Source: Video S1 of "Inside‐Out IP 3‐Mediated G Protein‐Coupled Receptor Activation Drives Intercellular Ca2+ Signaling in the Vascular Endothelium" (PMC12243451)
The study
The authors open rat mesenteric arteries flat to expose the endothelium, release caged IP3 with light in a chosen group of cells, image calcium across the field, and test what is needed for signalling between endothelial cells.

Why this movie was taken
It tests the role of calcium itself, using the calcium chelator BAPTA. Cells are loaded with the calcium dye Cal520/AM and caged IP3. Left panel, "Control"; right panel, "Localised BAPTA", the same preparation after BAPTA/AM (30 µM, 15 min, then time for it to become active in cells) was puffed from a pipette over the photolysis site and surrounding cells, under flowing saline. Grey is basal Cal520 signal; green is calcium activity (change in fluorescence); magenta is sulforhodamine B, marking where the puffed solution went. The yellow outline is not labelled but is most likely the photolysis site. The methods give about 30 s of baseline before uncaging. Printed clock 0.0 to 56.6 s. The scale bar is unlabelled (50 µm in the matching figure).

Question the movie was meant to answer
When and where does calcium change after IP3 uncaging, with and without local calcium buffering?

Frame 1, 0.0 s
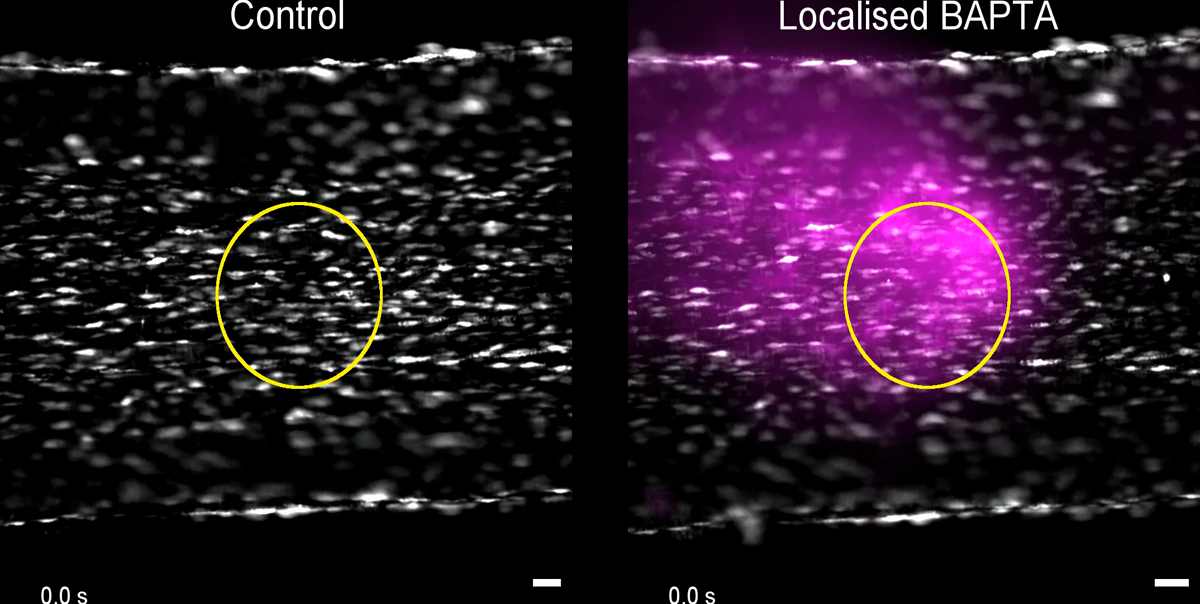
The endothelium, the single cell layer lining this opened rat mesenteric artery, is at rest before uncaging: in neither panel do cells show a clear calcium-activity signal, only basal Cal520 fluorescence. That basal signal picks out many small, elongated profiles (cells or their nuclei) lying mostly along the vessel axis, the alignment endothelium usually takes under flow.

In endothelium generally, agonists acting through phospholipase C generate IP3, which opens IP3 receptors on the endoplasmic reticulum. The released calcium drives nitric oxide production and hyperpolarisation, relaxing the underlying muscle. Gap junctions couple neighbouring cells, so a local signal can spread. Here light will free IP3 directly, bypassing the surface receptors, probably within the outlined patch of several dozen cells. Calcium appearing beyond it would imply communication between cells, perhaps by passage of IP3 or calcium, or by a released messenger.

BAPTA binds calcium quickly, so it tests whether a calcium rise in the targeted cells is needed for that spread. Sulforhodamine B shows that the puff covered the photolysis site and trailed along the vessel to one side, probably downstream, leaving cells on the other side largely unexposed. It marks where solution went, not how much active BAPTA each cell holds. The resting fluorescence cannot yet show whether buffering works.

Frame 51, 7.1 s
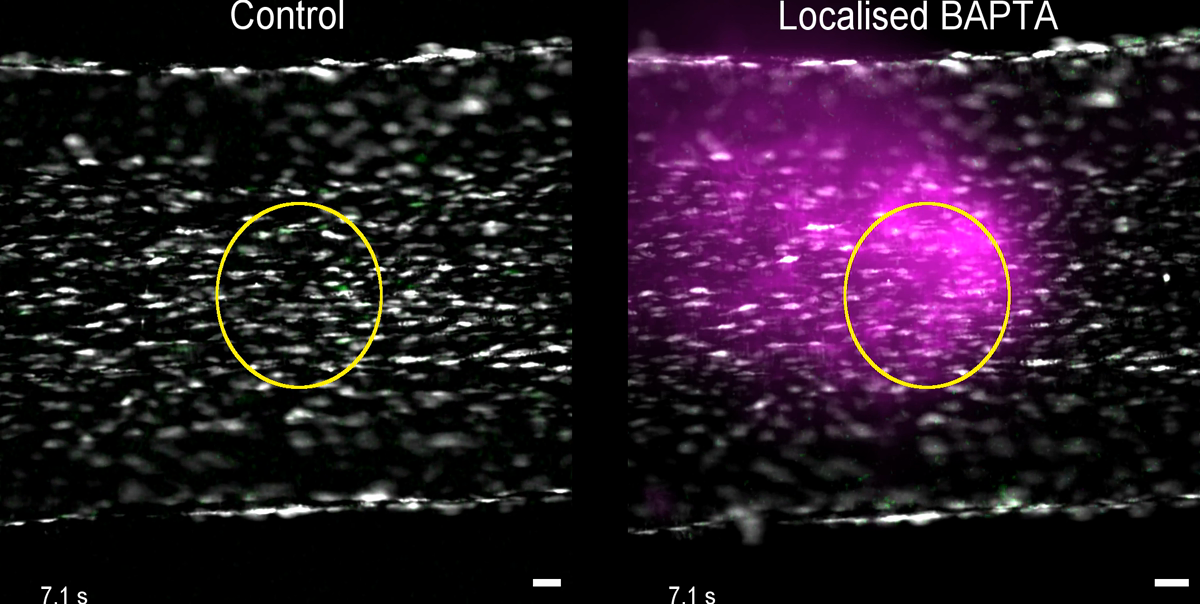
The control endothelium is still in its unstimulated baseline, with scattered single-cell calcium activity and no coordinated response. A cell just beside the outlined patch brightens from about 2.4 s, peaks near 5 s and is fading by 7.1 s. A few others, beyond the patch toward one vessel edge, are clearest near 3.5 to 4.7 s, and by 7.1 s different cells, inside the patch, show signal. These brief signals start at separate places and do not spread as a front, which argues against uncaging having begun.

In opened rat mesenteric arteries, about a fifth of endothelial cells fire such events within a minute (PMC5157078), and they arise from IP3 receptors (PMC6891240). That is probably the source here, though the weakest signals approach noise.

On the BAPTA side, the puffed cells show no clear activity. A spot at the lower vessel edge, outside the plume, rises and falls between about 4 and 8 s as strongly as the control events. It is probably an unpuffed cell firing, although a small movement at that bright edge could look similar. With events this sparse, and the sulforhodamine overlay possibly masking weak ones, quiet in the plume does not yet demonstrate buffering.

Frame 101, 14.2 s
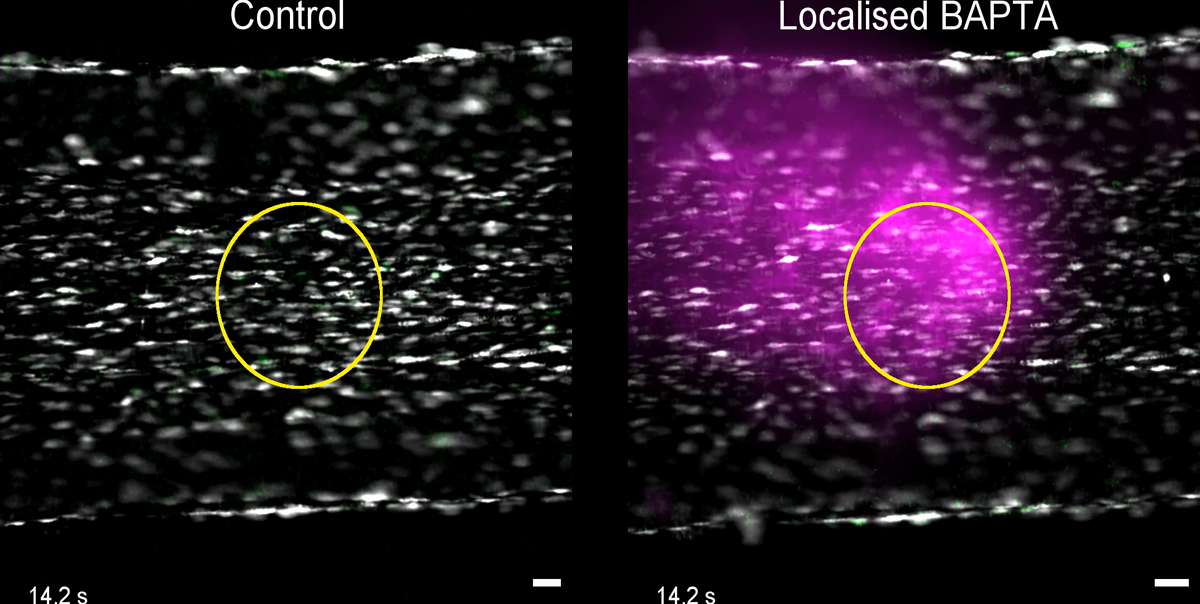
The control endothelium is still at baseline, with single cells raising calcium briefly at different times. One cell well beyond the outlined patch is brightest near 8.2 s and has faded by 10.7 s. Another, at the patch border, is clearest at 11.8 to 13.1 s and is weakening by 14.2 s, while a third just outside the patch becomes visible at about 13.1 s. No neighbours follow in sequence, so these rises stay local even though endothelial cells are generally gap-junction coupled. Probably each basal release is too small, or diluted and cleared too fast, to recruit the next cell. That gives a useful reference for judging any spread after uncaging.

On the BAPTA side, the puffed cells remain without clear activity. Outside the plume, one cell far along the vessel fires as strongly as the control cells, rising from about 7 s, peaking near 9 s and gone by about 12 s, so unpuffed cells in this preparation can still release calcium. Signal also begins at the upper vessel edge from about 13 s. Active unpuffed cells beside quiet puffed ones would fit local buffering, but too few events and the sulforhodamine overlay leave it unproven.

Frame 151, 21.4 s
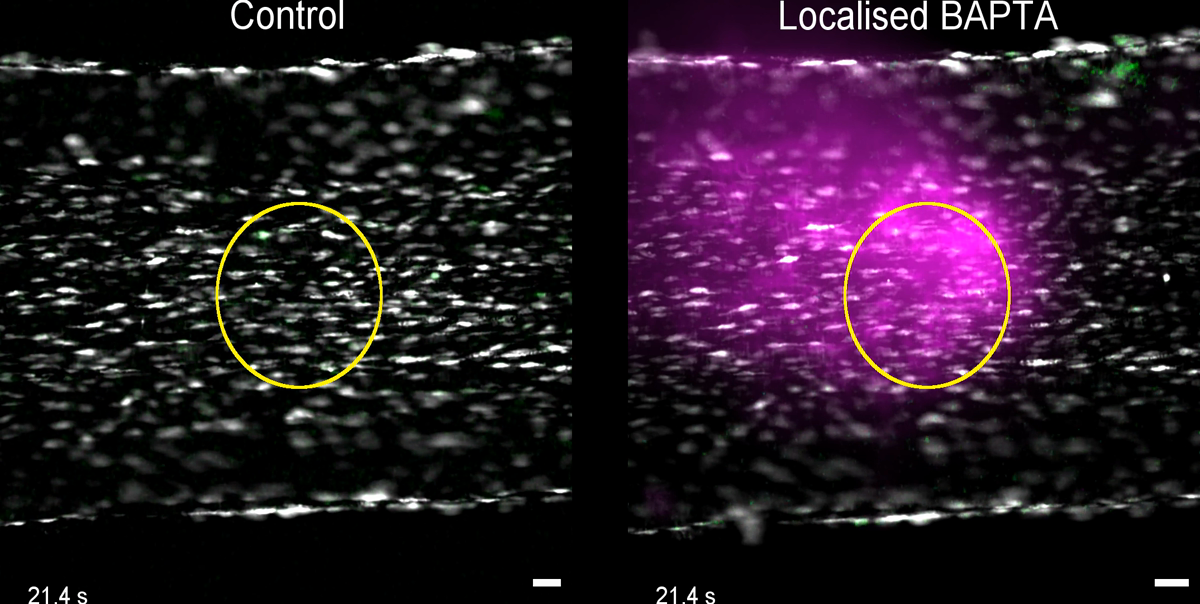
On the BAPTA side, a small group of endothelial cells near the upper vessel edge, outside the plume and far from the photolysis site, raises calcium without uncaging. Their signal builds from about 13 to 14 s, is strongest around 17.8 to 19.0 s, includes a separate spot farther from the edge at 20.2 s, and is only beginning to fade by 21.4 s. A smooth rise over several seconds, in a group that changes shape and includes a spot away from the edge, fits cellular calcium better than movement; the basal Cal520 picture is a fixed backdrop and cannot itself exclude movement.

The source is probably spontaneous IP3-receptor release passing between a few coupled cells, although neighbours firing independently, or stress near the pinned edge, could look similar. The puffed cells still show no clear activity.

In the control, one cell within the outlined patch is active from about 15.4 to 17.8 s and fades by 19.0 s without recruiting neighbours. Another beside the patch peaks near 18.7 s, and one inside it is visible at 21.4 s, so baseline continues.

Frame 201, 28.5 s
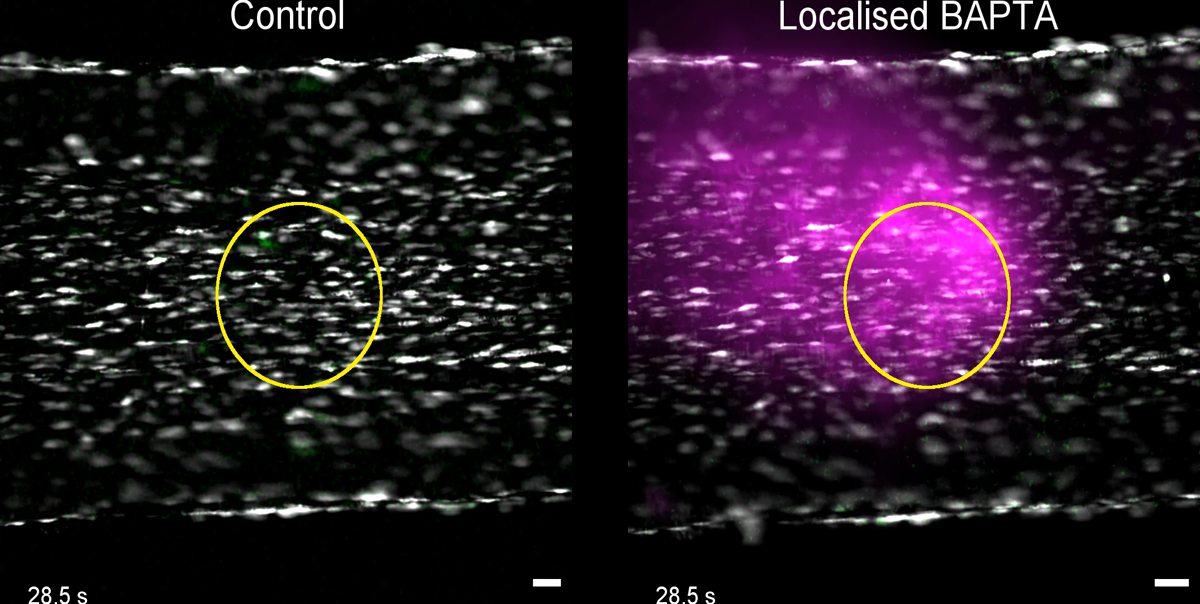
Both preparations are still at baseline: cells release calcium separately, and no coordinated rise starts from the outlined patch. On the BAPTA side, one cell outside the plume gives the sharpest transient so far, bright at 25.0 s, weaker at 26.1 s and gone by 27.4 s. A rise and fall this quick probably reflects a burst of IP3-receptor release that pumps soon clear. Faint signal appeared nearby at 22.5 to 23.8 s, but that is too little to show one cell triggering another.

The edge group shrinks to a small spot by 23.8 s and fades by about 26 s. The puffed cells still show no clear activity, consistent with buffering but not proof.

In the control, a cell beside the patch is active at 23.8 s. By 28.5 s, separate cells inside the patch and toward both vessel edges are weakly active. The one inside lies close to the cell seen at 21.4 s, so it may be firing again.

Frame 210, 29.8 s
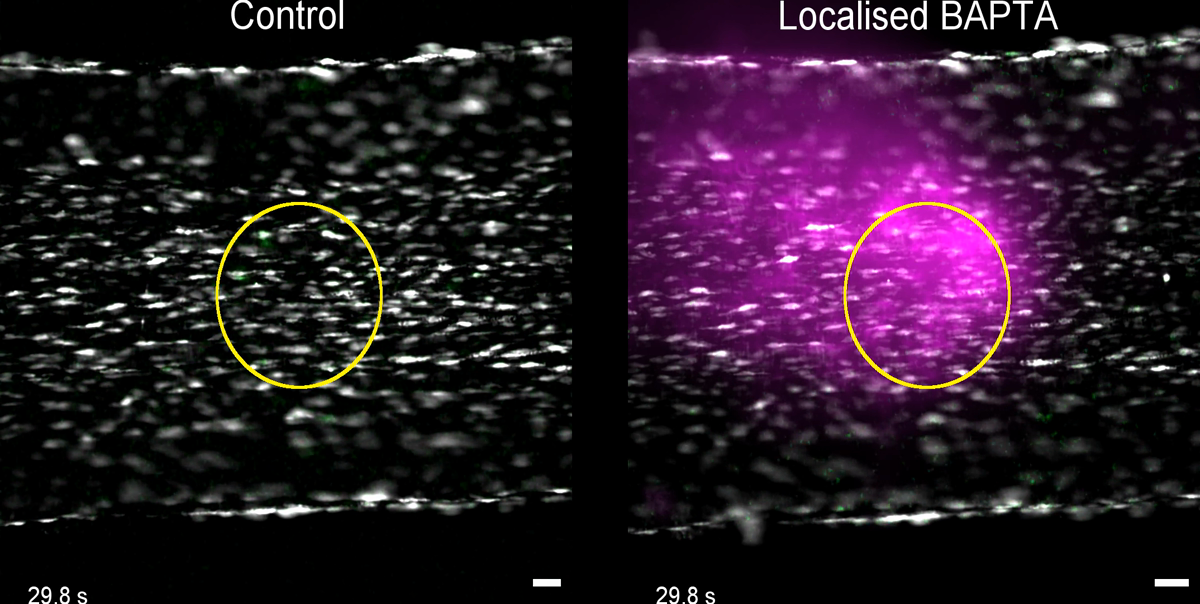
Neither endothelium shows a response to uncaging yet, although the roughly 30 s baseline is nearly over. In the control, the active cell inside the outlined patch is losing its calcium signal gradually, as is a cell toward the lower vessel edge, while the one near the opposite edge stays weakly active. A second cell within the patch becomes visible at about 29.1 to 29.4 s and is still faint at 29.8 s.

Light-released IP3 would be expected to raise calcium in many targeted cells nearly together, so one weak newcomer looks more like another spontaneous IP3-receptor release. The first cell could have triggered it, but the two are separated by cells without clear signal, so independent firing is more likely.

On the BAPTA side, a faint spot appears outside the plume at 29.7 to 29.8 s, too brief so far to call a transient. The puffed cells remain without clear activity, leaving buffering untested until IP3 is released.

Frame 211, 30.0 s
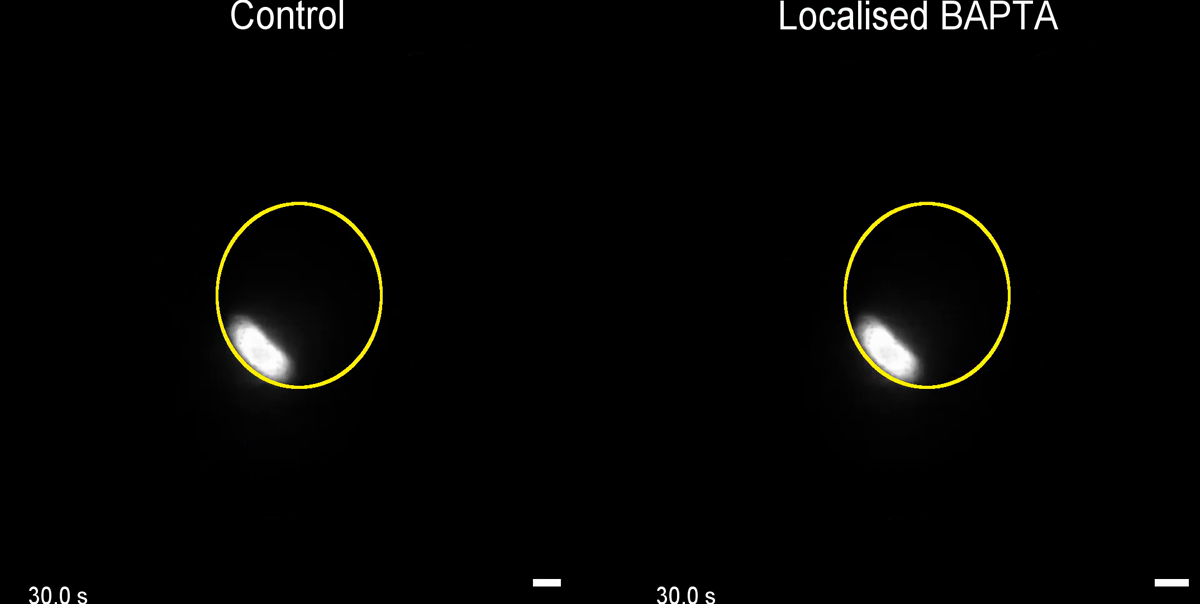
Uncaging probably begins here: a flash of light reaches the endothelium in both panels at 30.0 s, as expected after the 30 s baseline. The bright patch is the photolysis light rather than a calcium rise, since it has a sharp oval shape that ignores cell borders and swamps the Cal520 image. In the lit cells the light should cleave caged IP3 within milliseconds, so IP3 receptors on the endoplasmic reticulum can open without any surface receptor, but no calcium response can be read yet.

The flash covers a little under a tenth of the outlined area, at one margin, probably about a dozen cells or fewer. One instant cannot tell whether the rest of the patch will be lit as well. If it is not, early calcium elsewhere inside the outline would already be spread.

The lit area matches between panels, so the same region is stimulated. On the BAPTA side it lies within the sulforhodamine plume, though not in its brightest part, so buffering there remains to be shown.

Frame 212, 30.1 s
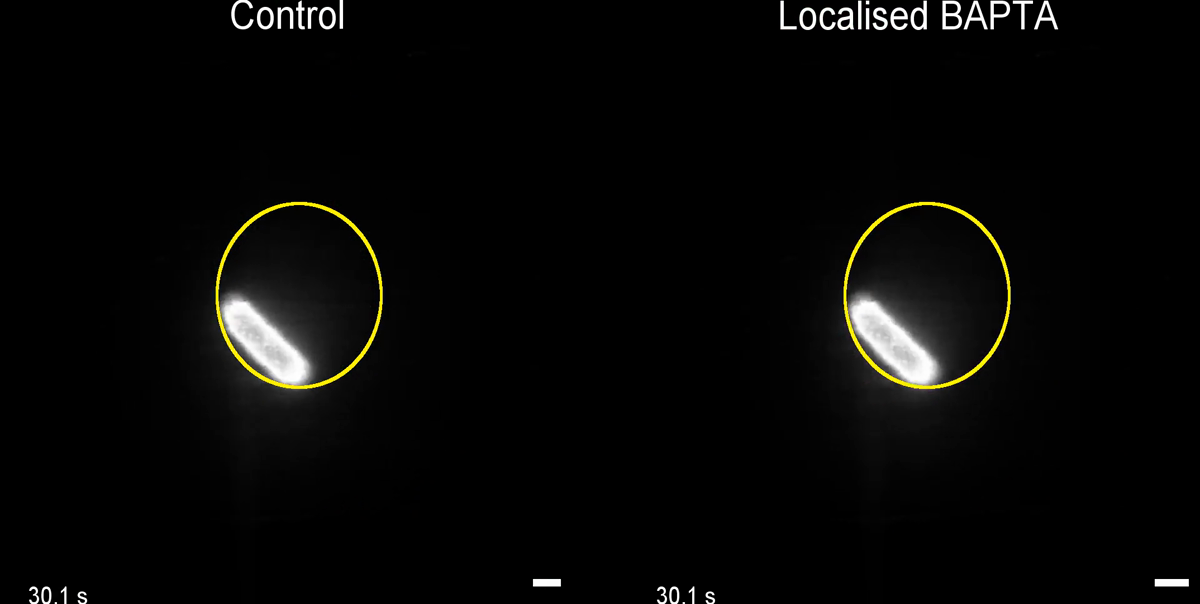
The light is now releasing IP3 in a second strip of endothelial cells, farther into the outlined patch. Over about 0.1 s the lit band has lengthened and shifted inward, and its ends still meet the outline. A beam scanning across the patch would do this, and a calcium wave probably would not, because the band is straight-sided, ignores cell borders and matches in both panels.

The first flash was therefore probably the start of a sweep, and the whole outlined patch is the likely target. Calcium rises inside it should then be read as direct responses first, and any early differences in timing may simply follow the scan.

Photolysis does not depend on calcium, so BAPTA should leave IP3 release intact and act on the calcium that follows, provided caged IP3 loading is similar. Neither panel shows a readable calcium response yet, because the light overwhelms the Cal520 signal.

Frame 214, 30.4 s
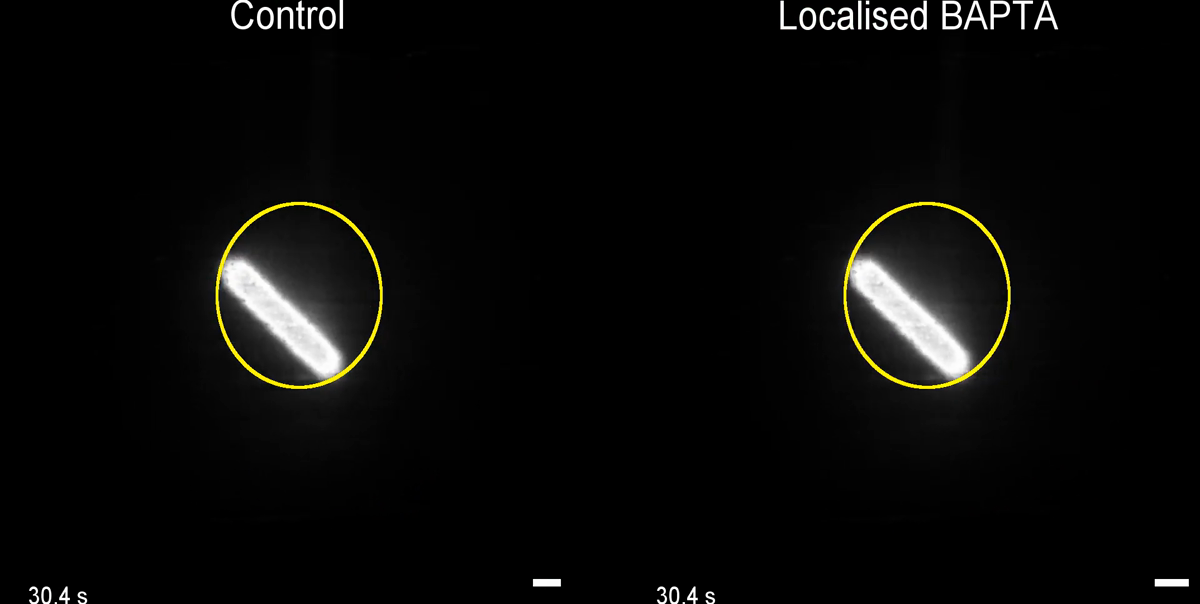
The light is still releasing IP3 strip by strip, and is now approaching the middle of the outlined patch. The lit band advances from 30.1 to 30.4 s, lengthening so that its ends keep meeting the outline. This strengthens the reading of a scan across the whole patch. Slightly more than half the patch has yet to be lit, so its cells should receive IP3 a few tenths of a second after the first ones.

IP3 receptors in other cells can open within tens to hundreds of milliseconds of uncaging, so the first-lit control cells may already be releasing stored calcium. The darkness behind the band does not argue against this, because Cal520 is unreadable everywhere during the flash. A faint glow beyond the outline is probably scattered light, which might free a little IP3 in bordering cells.

The band matches in both panels, so differences in scan timing should not explain a later difference with BAPTA.

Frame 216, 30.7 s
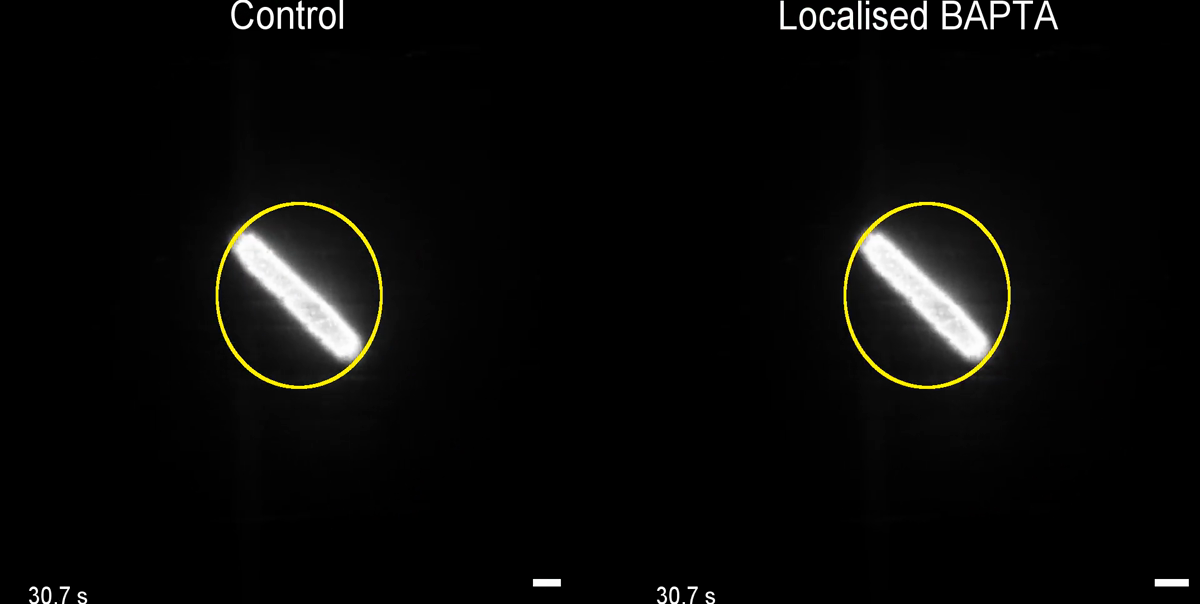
The light is now freeing IP3 in endothelial cells across the middle of the outlined patch, having moved steadily onward from 30.4 to 30.7 s. The lit band now spans the patch's full width, and about half the patch is still unlit. At this pace the last cells should receive IP3 near 31.4 s, more than a second after the first.

That staggering matters: if the bar is 50 µm, the beam advances at roughly 130 to 160 µm/s, whereas calcium waves between cells in other preparations usually travel at tens of µm/s. A fast sweep of calcium inside the patch could therefore simply follow the light.

The first-lit control cells have had about 0.7 s in which IP3 receptors could release stored calcium, but Cal520 remains unreadable in both panels. The band still matches on the BAPTA side, so buffering remains untested.

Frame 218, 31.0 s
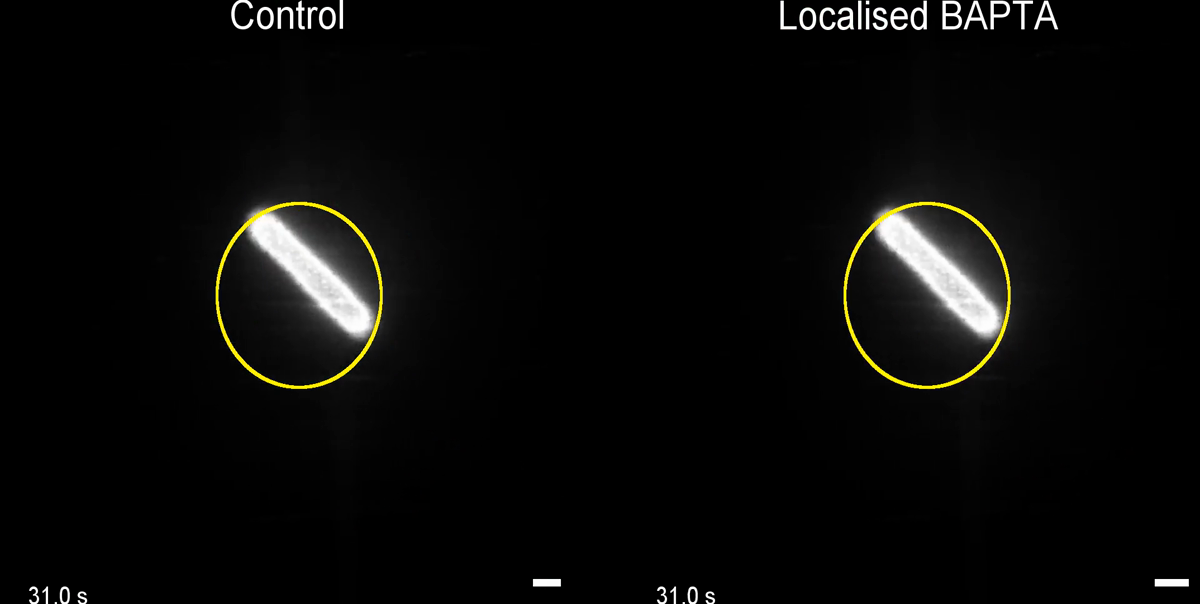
The light is now freeing IP3 in endothelial cells of the patch's second half, the sweep having passed the middle between 30.7 and 31.0 s. The lit band shortens as the outline narrows and its ends still meet the border, as a scan filling the whole patch should. Perhaps a fifth of the patch remains unlit, so uncaging should finish near 31.4 to 31.6 s.

The first-lit cells have now held released IP3 for about 1 s. In other cells IP3 generally persists for seconds before enzymes degrade it, so early- and late-lit cells should overlap in their raised IP3 despite the stagger. In the control, stored calcium is probably already leaving the endoplasmic reticulum, and some IP3 may be reaching bordering cells through gap junctions, but Cal520 cannot show either yet.

The band still matches on the BAPTA side, so the test of buffering waits for the light to end.

